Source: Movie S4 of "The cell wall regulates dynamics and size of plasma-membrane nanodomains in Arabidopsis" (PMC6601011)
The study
The authors use Airyscan imaging and single particle tracking to ask how proteins are organised and move in the plasma membrane of living Arabidopsis thaliana seedlings, and whether the cytoskeleton and cell wall influence this.

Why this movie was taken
It belongs to the plasmolysis experiments, in which NaCl or mannitol is used to separate the plasma membrane from the cell wall. The cells are hypocotyl epidermal cells of 5-day-old seedlings expressing p35S::paGFP-LTI6b, a photoactivatable GFP fused to the plasma-membrane protein LTI6b. Imaging is by TIRF, so the grey signal is fluorescence at or near the membrane, with labelled particles as small spots. Three panels, left to right: 1 h mock, 1 h 100 mM NaCl, 1 h 0.5 M mannitol. Magenta lines are not explained in the caption but are most likely the computed tracks of single particles. Frame interval and scale are not given for this movie; similar track images in the paper cover 60 s. No clock or scale bar is visible in the frames supplied.

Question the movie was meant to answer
How does paGFP-LTI6b move in the plasma membrane in mock-treated seedlings and in those treated with NaCl or mannitol?

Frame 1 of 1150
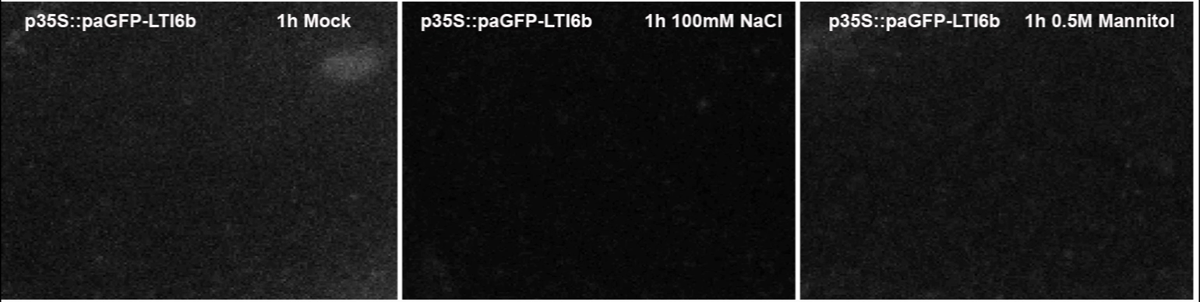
The system is the outer plasma membrane of hypocotyl epidermal cells, a fluid lipid bilayer that turgor normally presses against the cellulose wall, with cortical actin and microtubules on its inner side. LTI6b is a very small protein, known from other work to span the bilayer with two helices [PMC7835403], so it should diffuse fairly freely unless crowding, lipid organisation, the wall or the cytoskeleton hinders it. The paGFP tag stays dim until photoactivated, so lighting up only a few molecules lets single particles be followed. NaCl and mannitol draw water out of the cell, lowering turgor and, if the loss is large enough, pulling membrane from wall. The 0.5 M mannitol is the stronger osmotic challenge, while NaCl also adds ionic stress.

At this moment few paGFP-LTI6b particles stand out: each membrane shows only scattered, faint spots over diffuse haze, and no tracks are drawn yet, so mobility cannot be judged. The mock cell has the most haze and one broad oval glow, probably an out-of-focus or autofluorescent organelle. The NaCl cell is darkest, which could reflect less activated protein, membrane lying farther from the coverslip, or display scaling. Plasmolysis itself is not visible here.

The cell labelled mannitol needs care: its fluorescence matches, frame for frame, the LTI6b cell labelled mock in the paper's Movie S3, and its tracks match the control cells of Movies S1 and S2. One of these labels must be wrong, and it may be an untreated cell.

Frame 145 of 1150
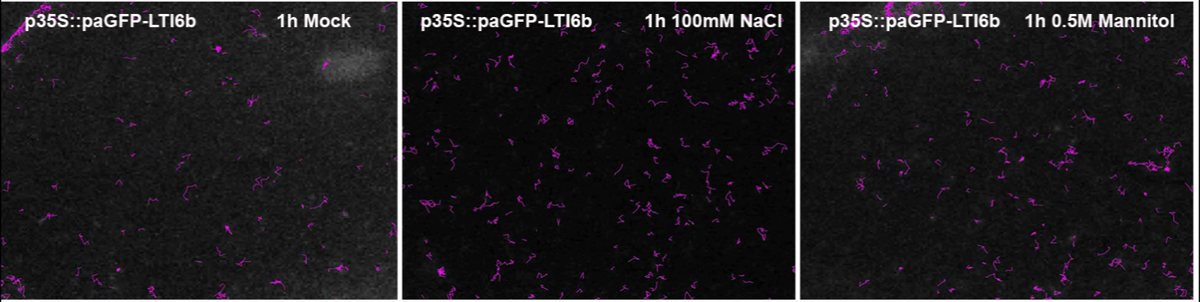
Single paGFP-LTI6b particles are now moving laterally within the plane of the membrane in all three cells. Most leave short, crooked paths with frequent reversals, as expected of thermally driven diffusion rather than motor transport along a filament. Some particles cover only a compact knot while others wander further, so mobility varies within each membrane, perhaps through transient confinement or simply the chance of short random walks. Finished paths stay on display, so their rising number is a running total, not protein accumulation. Paths probably end when paGFP bleaches or blinks, or when the tracker loses the spot.

The NaCl cell has the most paths, spread widely; the mock cell has fewest, but its haze may hide particles, so path number does not measure speed. In the mannitol cell, paths pile up repeatedly at a few sites, suggesting local retention or repeated detection of one structure. Dense bands at one edge of the mock and mannitol fields probably mark cell borders. No clear treatment effect on mobility is established yet.

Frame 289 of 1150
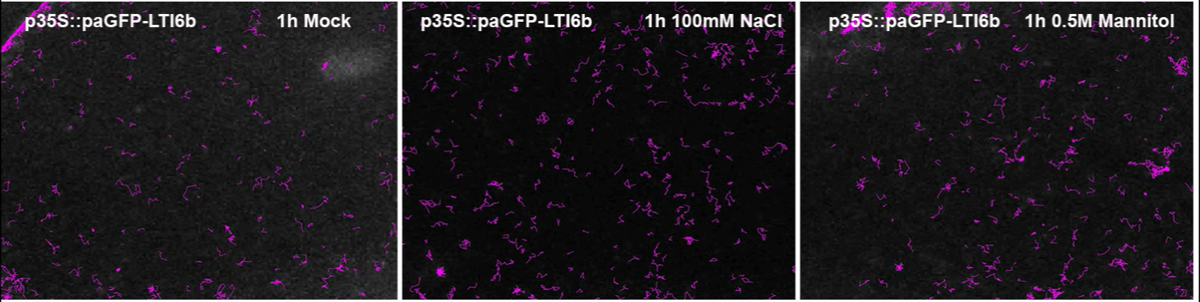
The paGFP-LTI6b particles keep diffusing within all three membranes, now at similar rates of detection: each cell gains about 250 new paths. Isolated mock paths look more compact than those in the NaCl and mannitol cells, but mock particles are also followed for less time, typically about 10 frames against 14, so they have less chance to spread. Over an equal time, particles in the mannitol-labelled cell move no farther than mock ones. NaCl particles may move somewhat farther, as a membrane less tightly held by the wall would allow, but the difference lies within the scatter so far.

In the mannitol-labelled cell, most isolated paths stay as they were while two patches keep gaining tracks. One fills in quickly and then slows; the other thickens mainly at one end. This supports the earlier idea of local hot spots. Each is probably a long-lived bright structure, a membrane fold or a cell border, redetected many times, though LTI6b lingering there is possible. The NaCl cell also gains a dense cluster and a compact knot, so hot spots are not unique to that cell.

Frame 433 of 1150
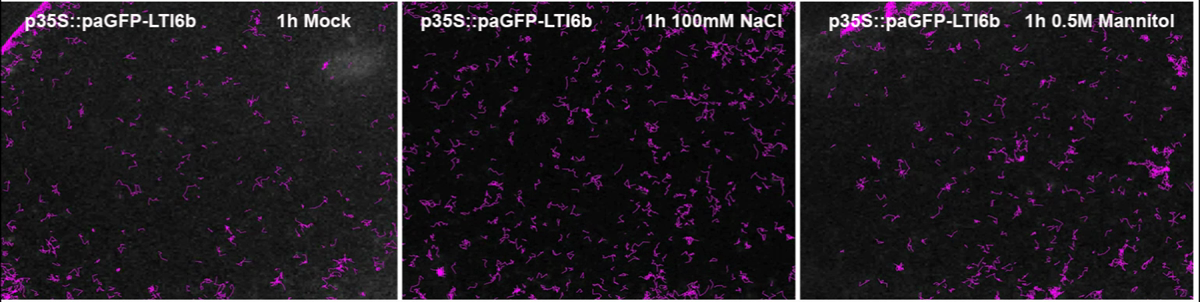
In the NaCl cell, more paGFP-LTI6b molecules become detectable and diffuse through the membrane. New paths appear no faster than in the other cells at first, then the rate roughly triples from about frame 361 and they spread across the field. The mock and mannitol-labelled cells keep a nearly steady pace, about three quarters of the NaCl total over the interval but fewer than half as many in its last third. Such a widespread rise is probably renewed photoactivation or membrane coming closer to the coverslip, rather than LTI6b delivery, which this movie cannot separate from them.

Within the NaCl membrane, one small tangle is built in episodes. A short path folds back into a knot by about frame 337, nothing is added for some 20 frames, then a separate path reaches in from the side and another bright particle adds to it. This fits several molecules crossing one patch better than a single LTI6b held there. A neighbouring path starts nearly straight, coils, then runs on until it joins another group, so compact and extended movement occur side by side and confinement, if any, is brief.

In the mannitol-labelled cell, another compact knot thickens and the large hot spot still gains paths along its flank, so local retention or redetection continues at selected sites.

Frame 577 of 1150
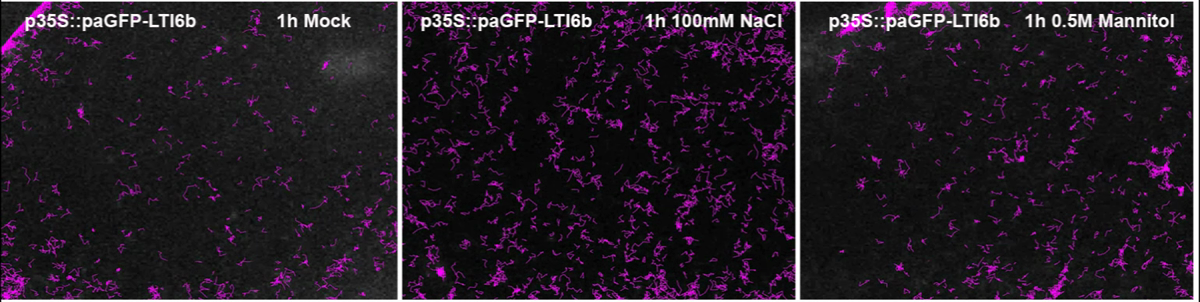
LTI6b keeps exploring the NaCl cell's membrane by short random walks, and new particles become detectable at about twice the previous pace across almost the whole field. The rise noted earlier therefore looks sustained rather than a brief burst, which fits continuing photoactivation or better detection in that cell; faster diffusion alone need not produce more paths.

Within this membrane, a few open paths become a dense, rounded tangle during the first half of the interval, which then changes little. A neighbouring chain of paths thickens later, mostly at one end. LTI6b may be held for a while in small membrane domains, perhaps by the cortical cytoskeleton or remaining wall contacts, but successive molecules crossing one patch would leave the same tangle.

The mannitol-labelled cell adds paths along a narrow streak running in from the lower border of its field, mostly early on, perhaps a membrane fold or cell border, while its large hot spot slows. The mock cell gains at least as many paths as the mannitol-labelled one, mainly near the edges of its field, so neither shares the NaCl rise. Treatment effects on mobility remain unresolved.

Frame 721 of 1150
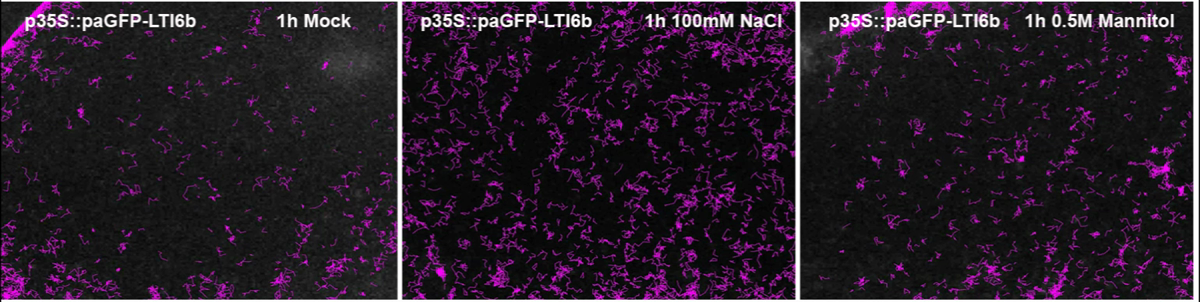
LTI6b continues its short random walks in all three membranes, and the NaCl cell again reveals the most new particles. Most new paths there are brief and crooked, with no shared direction, so transport along cytoskeletal tracks remains unlikely.

Within the NaCl membrane, one existing cluster gains an open path reaching in from its side early in the interval, then thickens further. A fresh group of short paths starts later in a previously sparse patch and builds stepwise. Such piecemeal growth favours several molecules sampling the same patch in succession over one molecule held there throughout, which weakens the earlier confinement reading for these tangles. Neighbouring gaps stay nearly empty, perhaps by chance, or because membrane there lies slightly farther from the coverslip.

The mannitol cell adds scattered short paths, while its large hot spot changes little. The mock cell gains few, mostly near its lower edge. Path counts still say more about detection than diffusion rate, so neither treatment can yet be said to change LTI6b mobility.

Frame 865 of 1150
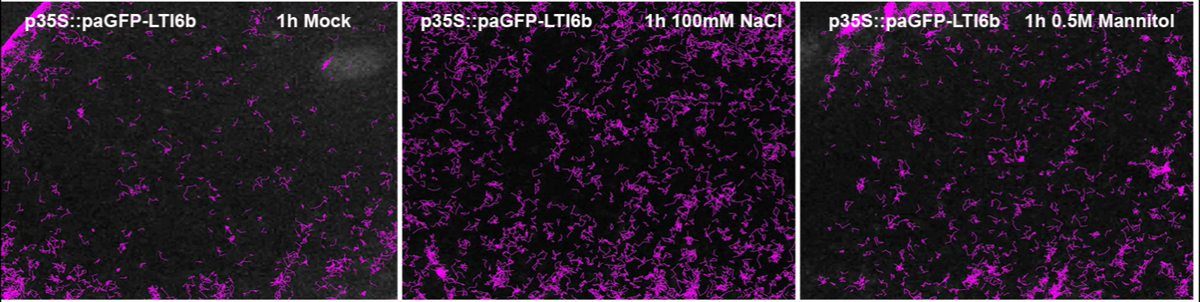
LTI6b particles now become detectable much more often in the mannitol-labelled cell, where new paths appear about 1.7 times as fast as in the previous interval, while the NaCl and mock cells keep roughly their earlier pace. The rise spans the whole membrane, so better photoactivation or detection is the likeliest cause; water loss would be expected to move membrane away from the coverslip.

Two lines near this cell's upper border fill in together. In one, a cluster thickens at its inner end, short paths bridge the gap to the next group, and a few more appear beyond it, leaving an almost continuous streak; the neighbouring line gains paths in the same stepwise way. Each addition is short and crooked, so both lines are built by separate, locally wandering particles rather than one travelling along them. They are distinct from the streak seen earlier at the lower border. Probably a membrane fold or cell border holds LTI6b there or brings it into the evanescent field. A Hechtian attachment cannot be inferred, since it is doubtful that this cell was plasmolysed. Membrane just below stays nearly empty.

The NaCl cell still adds paths, but unevenly: one rounded tangle and its surroundings barely change, so detection there has slowed locally. Relative mobility remains unresolved.

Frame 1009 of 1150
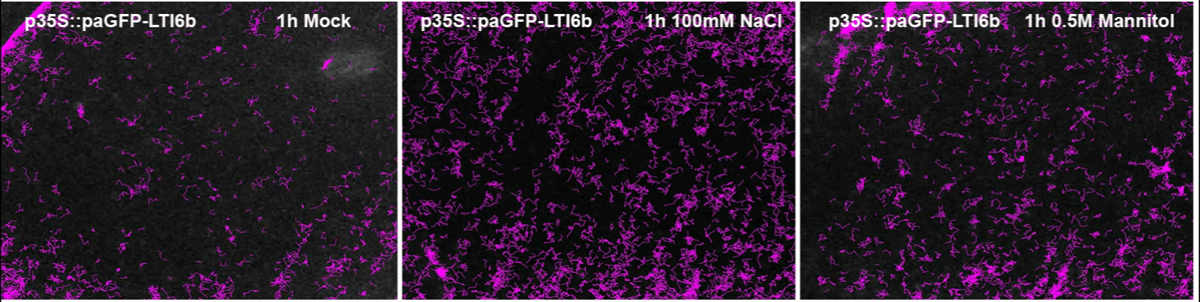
LTI6b keeps wandering over short distances in the mannitol-labelled cell, which now reveals new particles as often as the NaCl cell. There the pace has dropped by about a quarter, and in the mock cell by more than a third. Because this cell catches up although it may be untreated, how often particles appear cannot be read as a salt or osmotic effect.

Successive particles gather in one patch in the middle of this membrane. An open, branched group there first gains a few paths, then fills in and extends along its lower side around mid-interval, and thickens again near the end. Most additions are short and crooked, so the patch probably grows as separate molecules sample it, or as one structure is redetected, rather than by directed movement.

The compact knot nearby hardly changes, although particles are still being tracked around it. That weakens the idea of a permanently bright structure at this site: its source has probably bleached, blinked off or left the evanescent field. Retention sites, if real, may therefore be temporary. A small new group also forms to one side of the knot.

The NaCl cell adds scattered paths but leaves its sparse strip largely open. Relative mobility is still undecided.

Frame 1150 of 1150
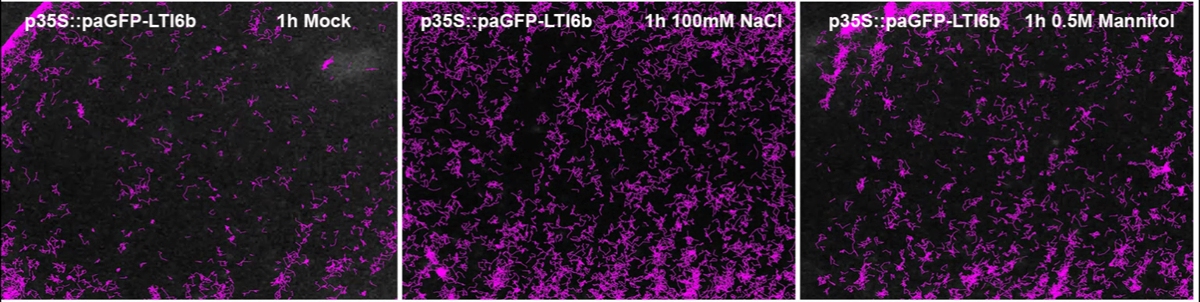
LTI6b is still wandering locally in the NaCl cell as the movie ends, and the rate at which new particles become detectable roughly doubles by mid-interval and then stays high. Most new paths are short and bent; they appear throughout but nearly half fall toward the lower border. The rounded knot above them barely changes, and the sparse band around it gains only a few paths. The unevenness therefore persists, probably because membrane distance from the coverslip or photoactivation varies across the cell, although real differences in LTI6b density are possible. The mannitol-labelled cell keeps adding paths at its recent pace and the mock cell remains slowest.

Overall, LTI6b moves by undirected, locally variable diffusion in all three membranes. Over the whole movie, displacement over an equal time is modestly larger in the NaCl cell, with squared displacement about 1.3 times that in mock, whereas the mannitol-labelled cell matches mock. A membrane less tightly held by the wall could let LTI6b move faster, but this is one cell each, and the darker NaCl field may favour the tracker. Plasmolysis was not seen, and 100 mM NaCl is osmotically much weaker than 0.5 M mannitol. The agreement with mock says nothing about mannitol, because the same recording serves as the untreated cell in Movies S1 to S3.

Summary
LTI6b is a small membrane protein floating in the plasma membrane, which turgor normally presses against the cell wall. Because few paGFP tags are activated at once, single particles can be tracked. At frame 1 only faint spots are visible. By frame 145 particles in all three cells are tracing short, crooked paths with frequent reversals and no shared direction, as expected of diffusion rather than motor transport. Some stay in compact knots while others roam further.

From about frame 361 the NaCl cell reveals new particles at a much higher rate than the others, and it ends with the most paths. The mannitol-labelled cell stays close to mock until about frame 577, then rises to match the NaCl pace between frames 865 and 1009, with repeated tracking at a few patches and along border streaks. The mock cell ends with the fewest, mostly toward its edges, and slows after frame 865. Finished paths stay drawn, so increasing coverage is a running total, not LTI6b accumulation. Frame interval is unknown, so real times cannot be given.

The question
The movie answers this only partly. In all three cells LTI6b moves by local, undirected wandering. Over an equal time, squared displacement in the NaCl cell is about 1.3 times that in mock, which would fit a membrane less restrained by the wall; with one cell each, and a darker NaCl field that may favour tracking, this is suggestive only. The compact look of mock paths near frame 289 largely reflects shorter tracking. The mannitol-labelled cell moves like mock, but its recording is the same one labelled mock in Movies S2 and S3 and shown as the control LTI6b cell in Movie S1. One label must be wrong, so this panel cannot show what mannitol does. Path numbers report detection rather than speed. Plasmolysis itself is not visible, and diffusion rates would need known timing and many cells.

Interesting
First, the mannitol-labelled panel repeats a control recording. I am highly confident of the match, which holds frame for frame in the fluorescence itself, but cannot tell which label is right. The original files, or a bright-field view showing whether the membrane had left the wall, would settle it.

Second, particles in that cell repeatedly appear at a few patches and along border streaks (frames 289 to 1150). These could be membrane folds or cell borders; reading them as wall attachments of a plasmolysed cell is unsafe. Co-imaging a wall stain and a second membrane marker, before and during plasmolysis, would test this.

Third, the NaCl membrane keeps a sparse band beside crowded areas (frames 721 to 1150), and some of its clusters grow in separate episodes, then nearly stop. Membrane may lie further from the coverslip in the band, or LTI6b may be scarcer. The episodes favour successive molecules sampling one patch over lasting confinement, with moderate confidence. Varying the TIRF angle, longer-lived dyes, comparison with simulated random walks, and actin or microtubule disruption would separate these.

